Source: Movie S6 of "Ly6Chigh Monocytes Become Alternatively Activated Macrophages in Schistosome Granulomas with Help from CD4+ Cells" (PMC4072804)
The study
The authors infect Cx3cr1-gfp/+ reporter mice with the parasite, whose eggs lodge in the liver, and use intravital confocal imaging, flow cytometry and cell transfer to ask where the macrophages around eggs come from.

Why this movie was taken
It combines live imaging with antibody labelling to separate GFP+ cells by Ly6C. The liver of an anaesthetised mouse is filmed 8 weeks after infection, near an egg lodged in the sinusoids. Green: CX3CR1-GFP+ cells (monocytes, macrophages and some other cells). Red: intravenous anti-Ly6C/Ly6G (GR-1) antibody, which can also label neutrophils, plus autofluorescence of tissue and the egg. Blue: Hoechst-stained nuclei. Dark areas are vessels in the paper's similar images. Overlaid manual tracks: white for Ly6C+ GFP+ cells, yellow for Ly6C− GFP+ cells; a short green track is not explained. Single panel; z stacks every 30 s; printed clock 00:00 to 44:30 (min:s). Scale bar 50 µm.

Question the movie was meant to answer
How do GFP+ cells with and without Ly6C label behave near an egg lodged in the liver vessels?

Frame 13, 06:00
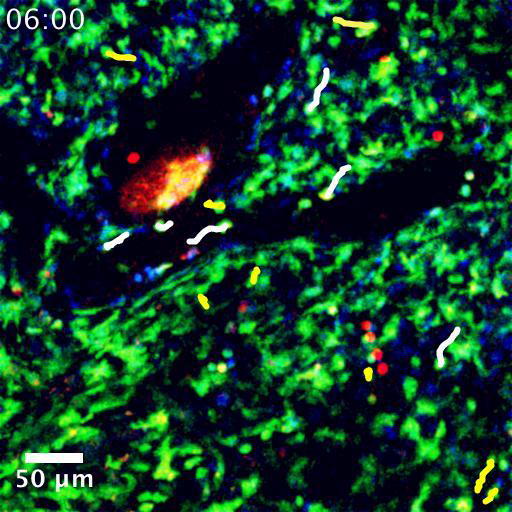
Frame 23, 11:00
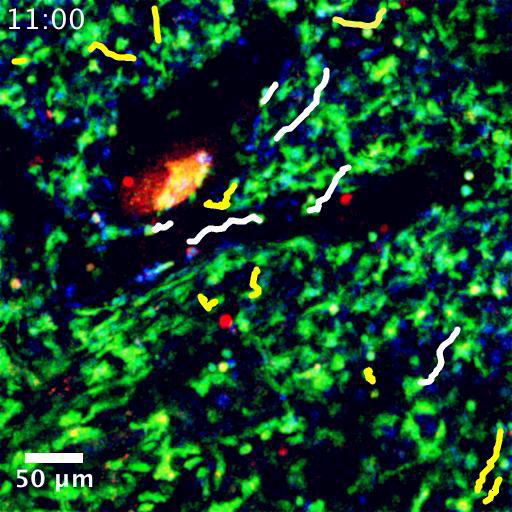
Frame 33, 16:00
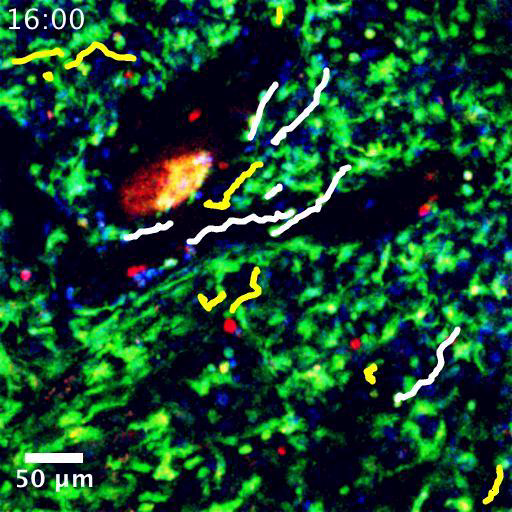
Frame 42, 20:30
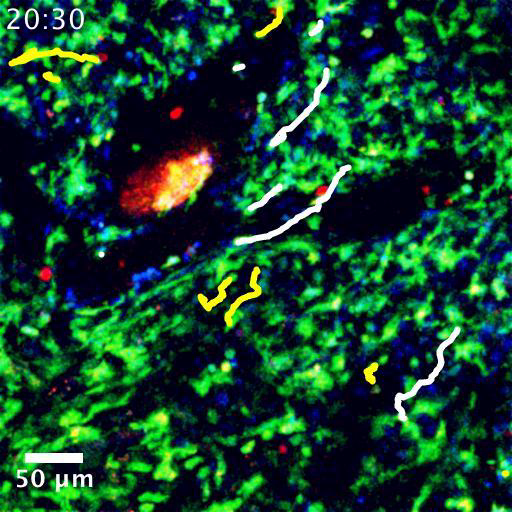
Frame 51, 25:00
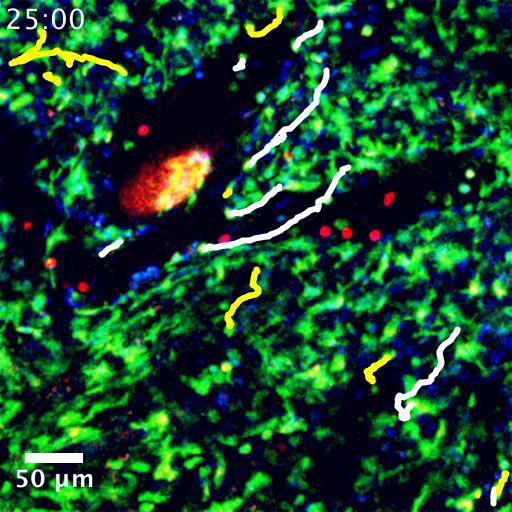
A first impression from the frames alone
Near the egg, Ly6C+ and Ly6C− cells may have opposite heading biases. Seen: two successive Ly6C− cells (about 03:30–17:30 and 24:00–33:30) move up the facing margin, away from the egg's lower side. Ly6C+ cells use overlapping paths mainly the other way: one descends from the tissue above to the egg's side, one creeps from the margin to beneath the egg, one runs down the egg from its tip, and one approaches from the far side along the vessel. Exceptions exist: an early Ly6C+ cell crawls away and the longest-tracked one passes by. Inference: the useful difference between the groups may be direction relative to the egg, not speed, for example through different chemokine receptors (CCR2 versus CX3CR1, not shown). Only two Ly6C− cells are involved, so chance is quite possible.

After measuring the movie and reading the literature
No proven Ly6C heading difference near the egg
Two Ly6C-negative cells did crawl away from a parasite egg lodged in a liver vessel, but four of nine Ly6C-positive cells did too, so this one movie cannot show that the two cell types steer differently.

The claim needs many eggs, 3D distances, blind labels and receptor blockade. None of these is available, and no other movie carries a Ly6C label. What can be tested in this one movie did not reach significance.

The paths are real. Both yellow-tracked (Ly6C−) cells near the egg left it, from 14 to 48 µm and from 22 to 49 µm. Of nine white (Ly6C+) tracks, five got closer: one came down from the tissue from 122 to 11 µm, one crept beneath the egg from 61 to 19, one approached from the far side from 43 to 10, and two others closed in without reaching it. A white and a yellow cell met head-on in one lane, as Figure 7C also shows. Tissue drift is under 2 pixels.

But four of nine white tracks left too; the reader counted one, plus a passer-by. The best-matched white cell starts beside the egg alongside the first yellow cell and leaves the same way, from 34 to 92 µm. Among tracks starting within 40 µm, all six moved away, with mean changes of +30.5 µm for yellow and +26.8 for white (p=0.4).

Some results lean the reader's way. Within the same 10-50 µm zone, yellow cells receded at 2.4 µm/min while white averaged -0.4 (p=0.11). Net change gives p=0.11 and direction alone p=0.45. Nor does geometry fully explain why near starters leave: virtual eggs placed in the uninfected movie S2 predict 59%, and my 40 µm cut was chosen after seeing the data. Two yellow cells cannot settle this.

Farther away, yellow pieces were not biased away from the egg: 11 of 15 ended closer, against 8 of 14 white (rough). Pooled tracks in other infected movies were about evenly split: 15 of 32, 5 of 8 and 16 of 34 closer.

Figure 7B supports the labels of the second yellow cell and, by position, two white ones. The labels of the first yellow cell and its white match could not be verified in the rendered film.

The source paper, the nearest I opened, draws these tracks and says both subsets crawl near an exposed egg; it plots only pooled speed, duration, arrest and confinement. It and a later review describe crawling independent of flow direction, so two-way traffic is expected.

My judgement: small numbers and start position most likely made the contrast. A modest heading difference at this egg is not excluded; its cause, including CCR2 or CX3CR1, is untested.

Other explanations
1. Subset-specific steering (CCR2 or CX3CR1): about 12%. For: 2 of 2 yellow leave, 5 of 9 white get closer; distance-zone trend p=0.11. Against: 4 of 9 white leave; matched-start change equal; far yellow pieces are not biased away, 11 of 15 end closer. No receptor was measured or blocked.

2. Flow or vessel-axis bias by subset, unrelated to the egg: about 8%. 7 of 9 white run left/down, B and G run right, both yellow run right/up. This again rests on two yellow cells; flow was not measured.

3. Wrong colour call for at least one cell: about 10%, overlapping the above. Fig 7B supports the labels where it can: the elongated margin cell is anti-GR-1 negative and the two round cells beside it positive; by position and Fig 7C these match Y2, A and F (match inferred). For Y1 and B it is open: in frame 1, before the overlay, Y1 has mean red 85 (red/green 0.41) and B 62 (0.30). Rendering, compression and Hoechst make this weak.

4. Identity swap in Y1: about 5%. It goes from round to streak at frames 13-17, but gradually, and B stays separate.

5. Drift: rejected; at most 1.6 px in tissue against net moves of tens of pixels.

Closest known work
Nearest opened: PMC4072804, the source. Same tracks are drawn and both subsets crawl near the egg; it does not analyse heading by subset. That comparison is all that would be new, and it is not established here.
PMC8485030 (passages read): review; patrolling-monocyte crawling in microvessels is independent of flow direction, with random and signal-informed modes; classical monocytes arrest and transmigrate more often. No eggs or subset heading.
PMC5742122 (passages read): review; downstream bias only in arteries; neutrophil crawling needs a chemotactic gradient, contrasted with monocyte patrolling. No schistosome.
PMC10945343 (passages read): CX3CR1 cells in fibrotic liver; speed, arrest and confinement, no heading by Ly6C in those passages.
PMC3898614, PMC7062284, PMC7815046 (search abstracts only): Ly6Clow retention or recruitment at danger signals; macrophage recruitment to schistosome eggs in zebrafish.
My searches found no paper on subset heading at schistosome eggs.

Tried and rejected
Drift as the cause. Identity switch between Y1 and B. Re-classing cells by red/green ratio: contaminated by overlay and compression. Automatic whole-field linking: rough count only, as tracks split and lines vanish. Pooled egg bias in S3-S5: balanced, but few near-egg tracks (4 in S5, 2 in S3, none in S4). My first idea that geometry alone explains the sorting by start distance: only partly, since virtual eggs in S2 give 59%, not 100%; tracks there can cross the virtual egg, so it is an imperfect null.

